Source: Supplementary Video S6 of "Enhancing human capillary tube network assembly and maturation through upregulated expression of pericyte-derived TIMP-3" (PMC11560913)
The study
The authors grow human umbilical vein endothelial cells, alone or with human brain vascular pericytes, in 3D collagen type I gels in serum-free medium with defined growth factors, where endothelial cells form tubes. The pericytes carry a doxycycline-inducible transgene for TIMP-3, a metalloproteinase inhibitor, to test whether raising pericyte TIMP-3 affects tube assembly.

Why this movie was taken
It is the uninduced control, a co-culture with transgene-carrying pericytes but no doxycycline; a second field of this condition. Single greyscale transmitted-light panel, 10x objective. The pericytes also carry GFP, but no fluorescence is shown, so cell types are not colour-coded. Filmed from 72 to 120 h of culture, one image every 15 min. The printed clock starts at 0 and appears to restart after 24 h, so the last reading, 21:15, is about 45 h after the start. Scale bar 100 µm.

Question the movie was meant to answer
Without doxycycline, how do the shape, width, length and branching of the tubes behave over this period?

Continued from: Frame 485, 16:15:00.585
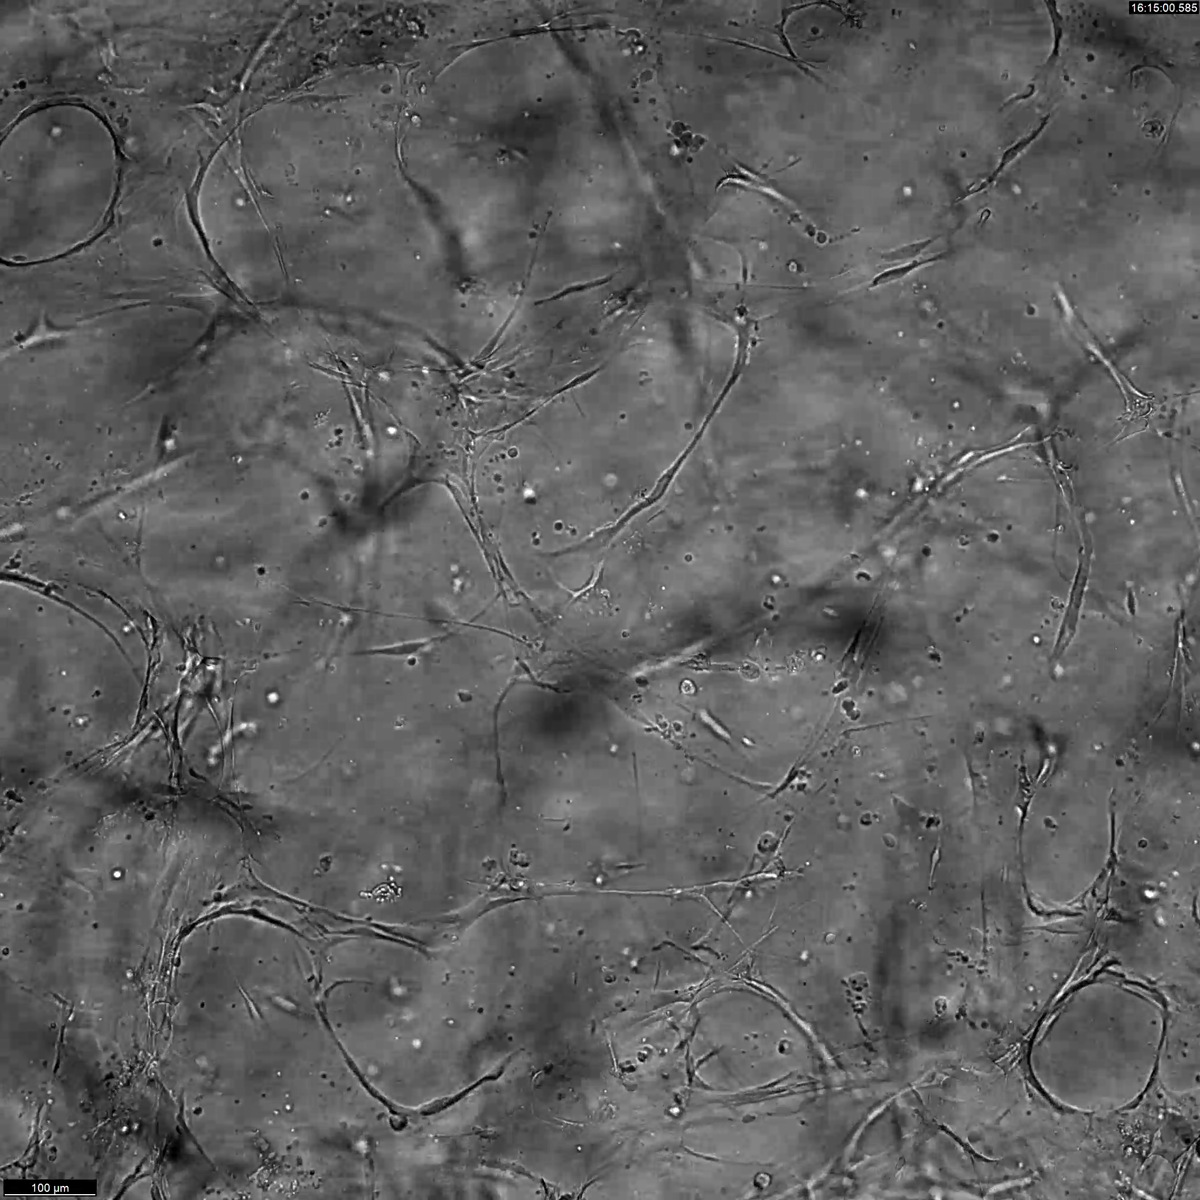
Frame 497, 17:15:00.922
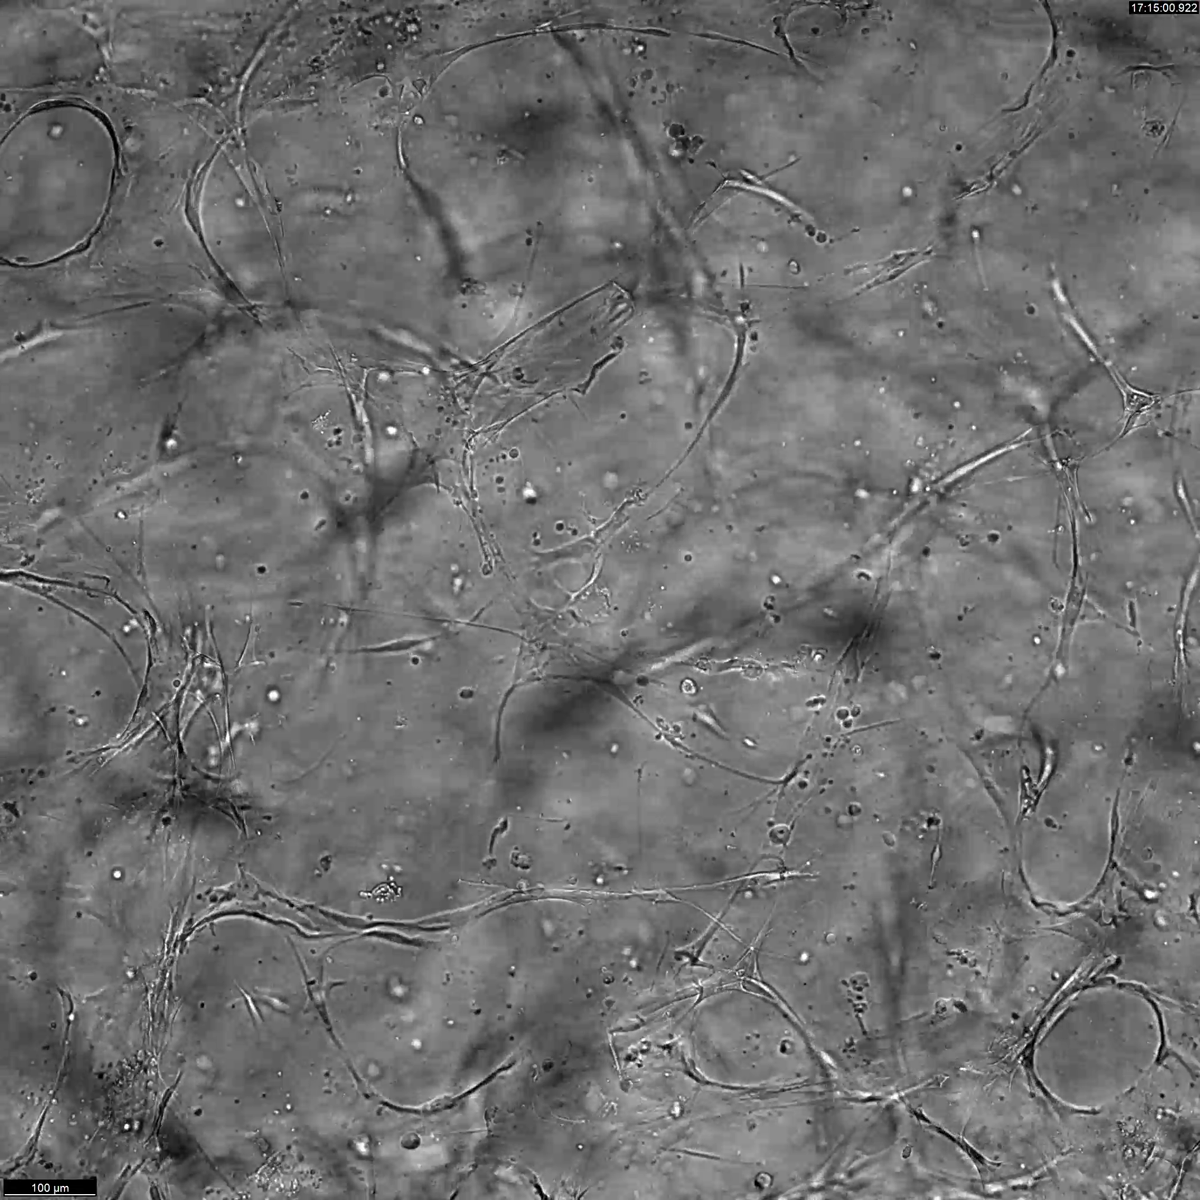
The cells keep exchanging links, and one cell apparently leaves its branch. In the close-up, the hanging branch at left concentrates material at its lower end, then splits within about 45 minutes. A compact, elongated body lies about 50 µm further toward the lower cord, while the shortened branch remains above it. Probably a leading cell released its follower and migrated on, though a contracting fragment is possible. Nearby, a slender limb below that cord thickens into a spindle, more likely because cell bodies gather there than because a lumen opens.

Above, the free spindle beside the central hub joins a hub strand, forming a long straight branch with a hooked end. The double cord below the hub loses its lower attachment and ends bluntly, although defocus may hide thin remnants.

At right, the upright cord sends a fine process about 60 µm toward the U-shaped cord, apparently touching it. The smooth side rings persist without obvious widening, again outlasting the newer bridges.

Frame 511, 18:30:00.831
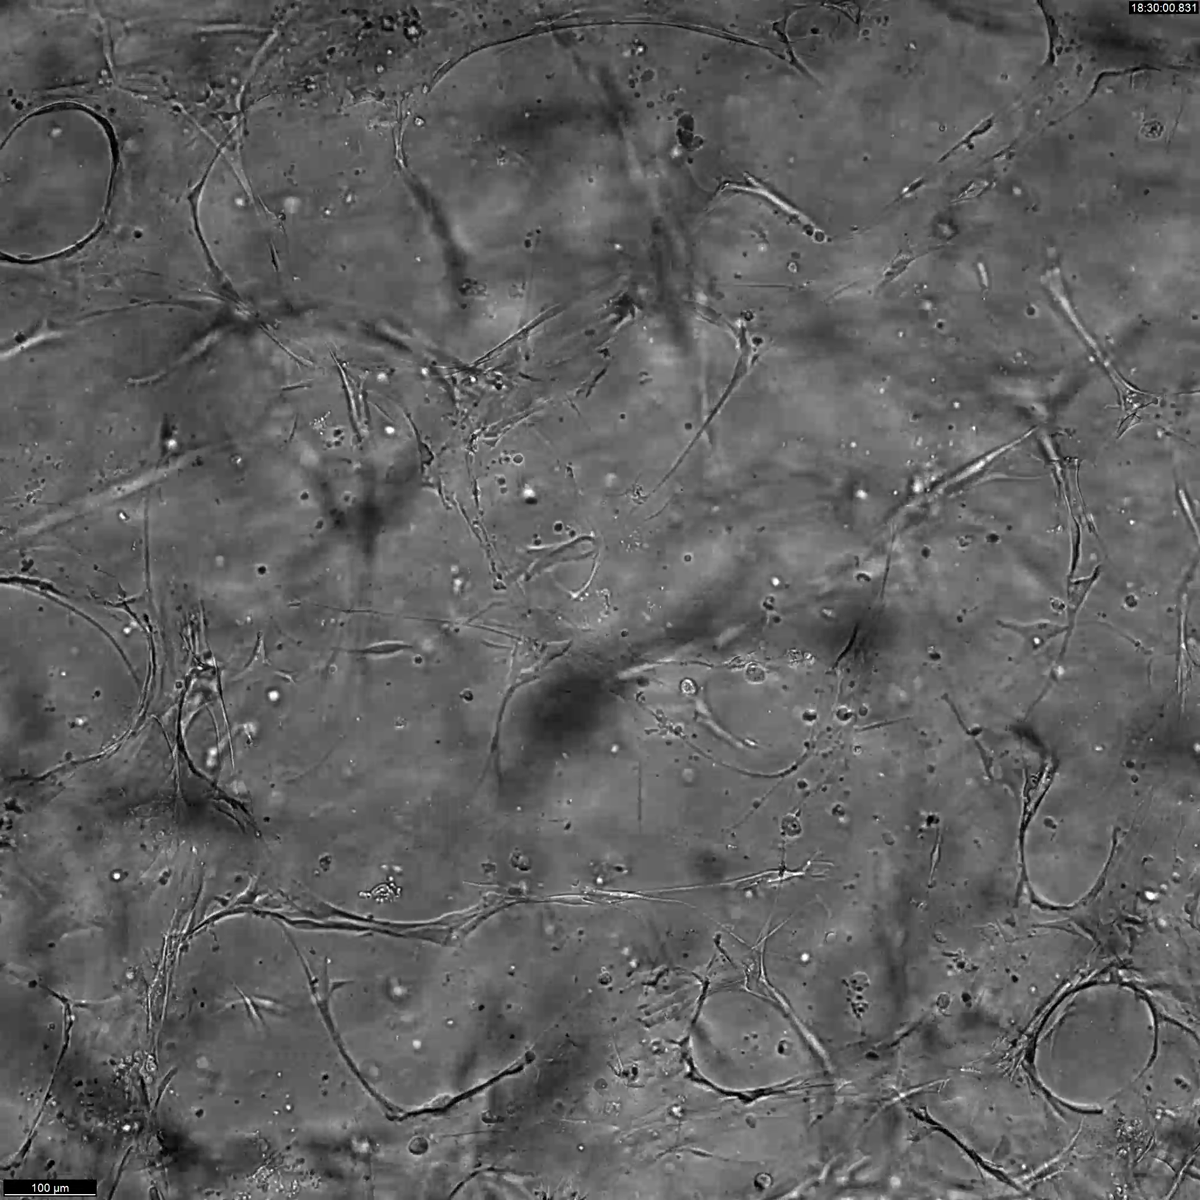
The cells are rounding a loose loop into a nearly closed ring while shedding its outside attachments. In the close-up, the lower loop's frayed left side draws into one smooth limb, with its hooked upper end nearing the apex junction. The thin links from this apex to the horizontal cord are lost. Tension shared around the loop probably smooths it, perhaps along a weak spot or old tunnel in the collagen.

The compact body below the hanging branch shortens, moves roughly another 30 µm to the edge of the lower cord within half an hour, and is no longer separately visible by 45 minutes. A migrating cell joining the cord would fit that course, although death, fragmentation or departure from focus cannot be excluded. The branch itself lengthens again, and the small spindle inside the thin arc also lengthens.

At right, the U-shaped cord swaps its left-hand route, joining the short limb above and leaving a detached strand, while its other limb shortens. The upper-right cord breaks into fragments, and a strand now bends toward the right margin. The side rings persist without widening.

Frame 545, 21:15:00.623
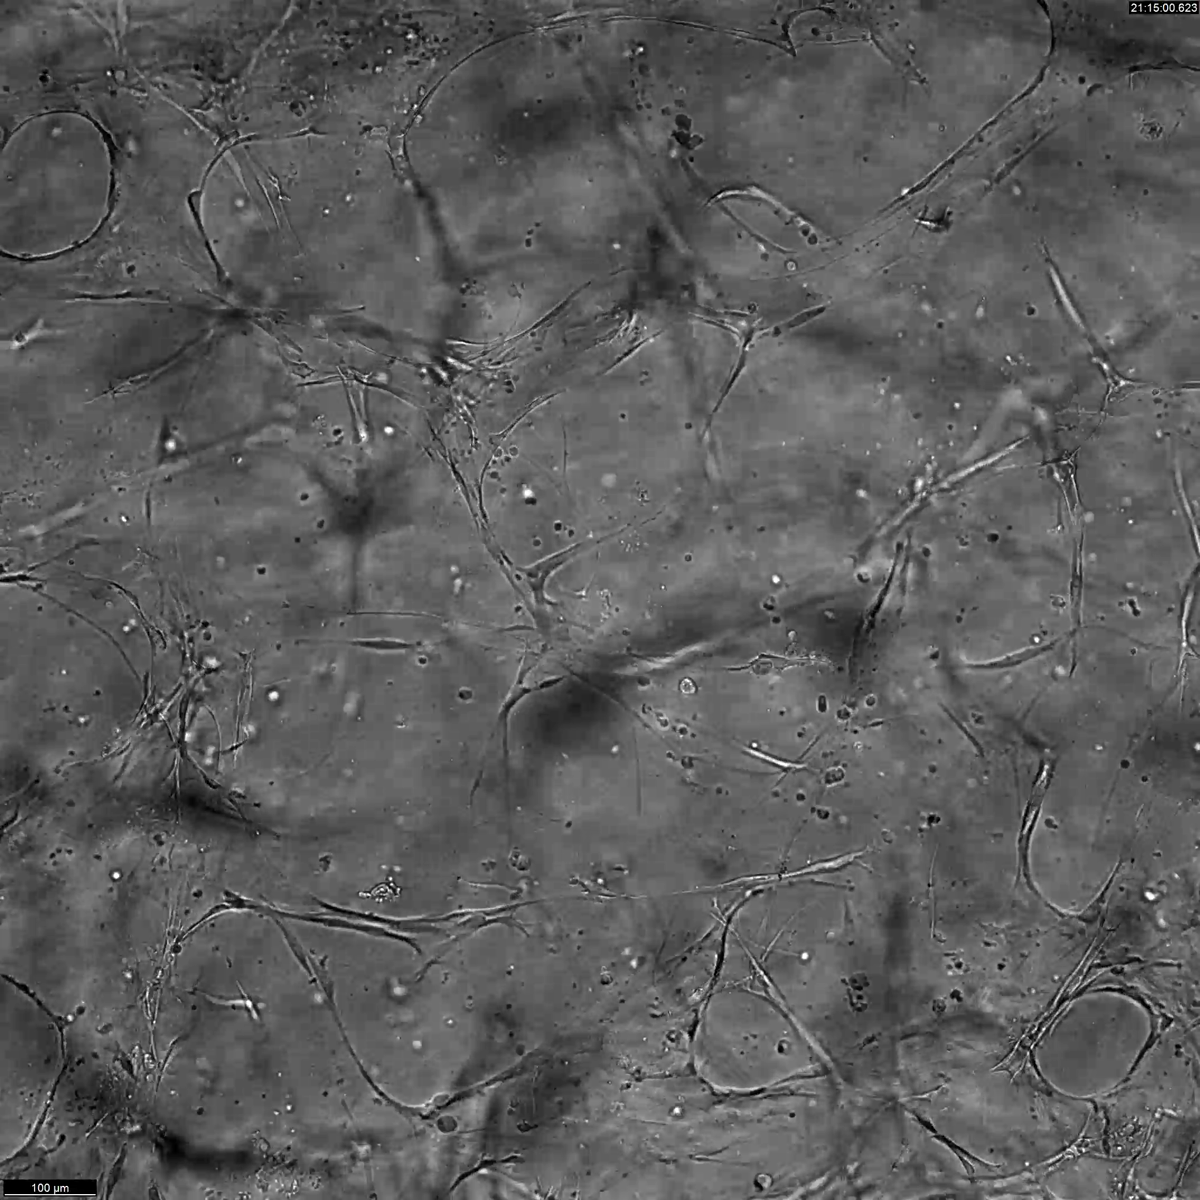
The co-culture ends the film still rerouting its network, repairing some links as it gives up others. In the close-up, the ring's left limb bypasses the apex junction and climbs roughly 90 µm to meet the horizontal cord. The ring I called nearly closed was therefore temporary. The horizontal cord's right end thickens and advances while its middle thins to a thread, as expected if cells migrate toward that end. The spindle inside the thin arc stretches to about 100 µm in the first hour, then shortens as it shifts some 50 µm toward the arc's far end, and the arc loses its upturned limb. Extending the front and then drawing in the rear is how a migrating cell advances.

Above, the looped cell becomes a branched junction, apparently linking the upper chain to the strand below. The upper-right fragments rejoin as one smooth cord, so that break was temporary too, possibly along an old tunnel. The left-edge arc frays and loses its lower limb, although two other rings persist.

Over the filmed 45 hours, then, tubes remain generally slender, while length and branching change through reversible connections. Without the induced condition, this movie cannot show what TIMP-3 does.

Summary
In this 3D co-culture, endothelial cells and pericytes form a branched network in collagen. In such cultures, membrane-type metalloproteinases open tunnels for tubes and pericytes keep the tubes narrow and elongated (PMC9441561). The film begins at 72 h with multicellular cords already linked, some with paired borders suggestive of lumens. For the first half hour the layout holds while free processes probe. By about 8 h even a thick cord disappears, showing that established links are not fixed. From 8 to 20 h, cells extend processes, straighten some cords and withdraw others, including a retraction of about 130 µm near 13 h. After the clock restarts, exchange continues. A smooth ring closes at lower right by about 11:15 (about 35 h elapsed). A large central loop is present at 15:15 (about 39 h) and open an hour later. By 21:15 (about 45 h), slender strands and smooth rings remain, with fewer continuous cords in the centre. Protrusion, migration and actomyosin contraction probably drive this turnover; cords leaving the focal plane exaggerate some losses.

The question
The movie answers this partly. Without doxycycline, tubes stay generally slender and show no general widening. Several thick, multicellular cords at 00:00 give way to thinner strands. Individual lengths change in both directions as cells extend, join and retract, but the total length of strongly contrasting cord in this plane falls by about a quarter; faint strands are not reduced in the same way, so thinning or movement out of plane may explain part of it. Branching is dynamic: links form, break and sometimes return. Shape shifts from an irregular mesh toward straight strands, arcs and rings, seen by comparing 00:00, 12:00, then post-restart 05:00, 15:15 and 21:15. One focal plane cannot establish total length, branch number or lumens. Without cell labels, the pericytes' contribution is unresolved; in other co-cultures pericytes travel along tubes and occasionally cross between them (PMC9441561), so some free spindles here could be pericytes. No induced culture is shown for comparison.

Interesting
First, smooth rings shrink while persisting. The upper-left ring falls from roughly 220 µm tall at 12 h to 160 µm near the end, and the lower-right ring, which closes only at about 35 h, tightens from about 150 to 140 µm. Cells may be contracting around a matrix hole or weak zone. I am fairly sure of the shrinkage at upper left, less so of the small change at lower right, and unsure of the cause. Collagen reflection imaging plus myosin inhibition would test it.

Second, a granular clump and a bright particle in the gel stay within about 5 µm of their places for 45 hours while nearby cords are rerouted. Cells may therefore move through the gel, or within cleared spaces, rather than dragging it in bulk. Confidence is moderate, because particles may lie at other depths or in loose cavities. Embedded fluorescent beads and 3D tracking would tell.

Third, some lost links return along similar routes, such as the upper-right cord. Cells may reuse tunnels or leftover basement membrane; once tunnels exist, endothelial tubes can migrate and remodel within 3D matrices without further membrane-type metalloproteinase activity (PMC9441561). Confidence is low, since defocus can mimic loss. Live imaging of labelled collagen and cells, then staining for laminin or collagen IV, could test this.

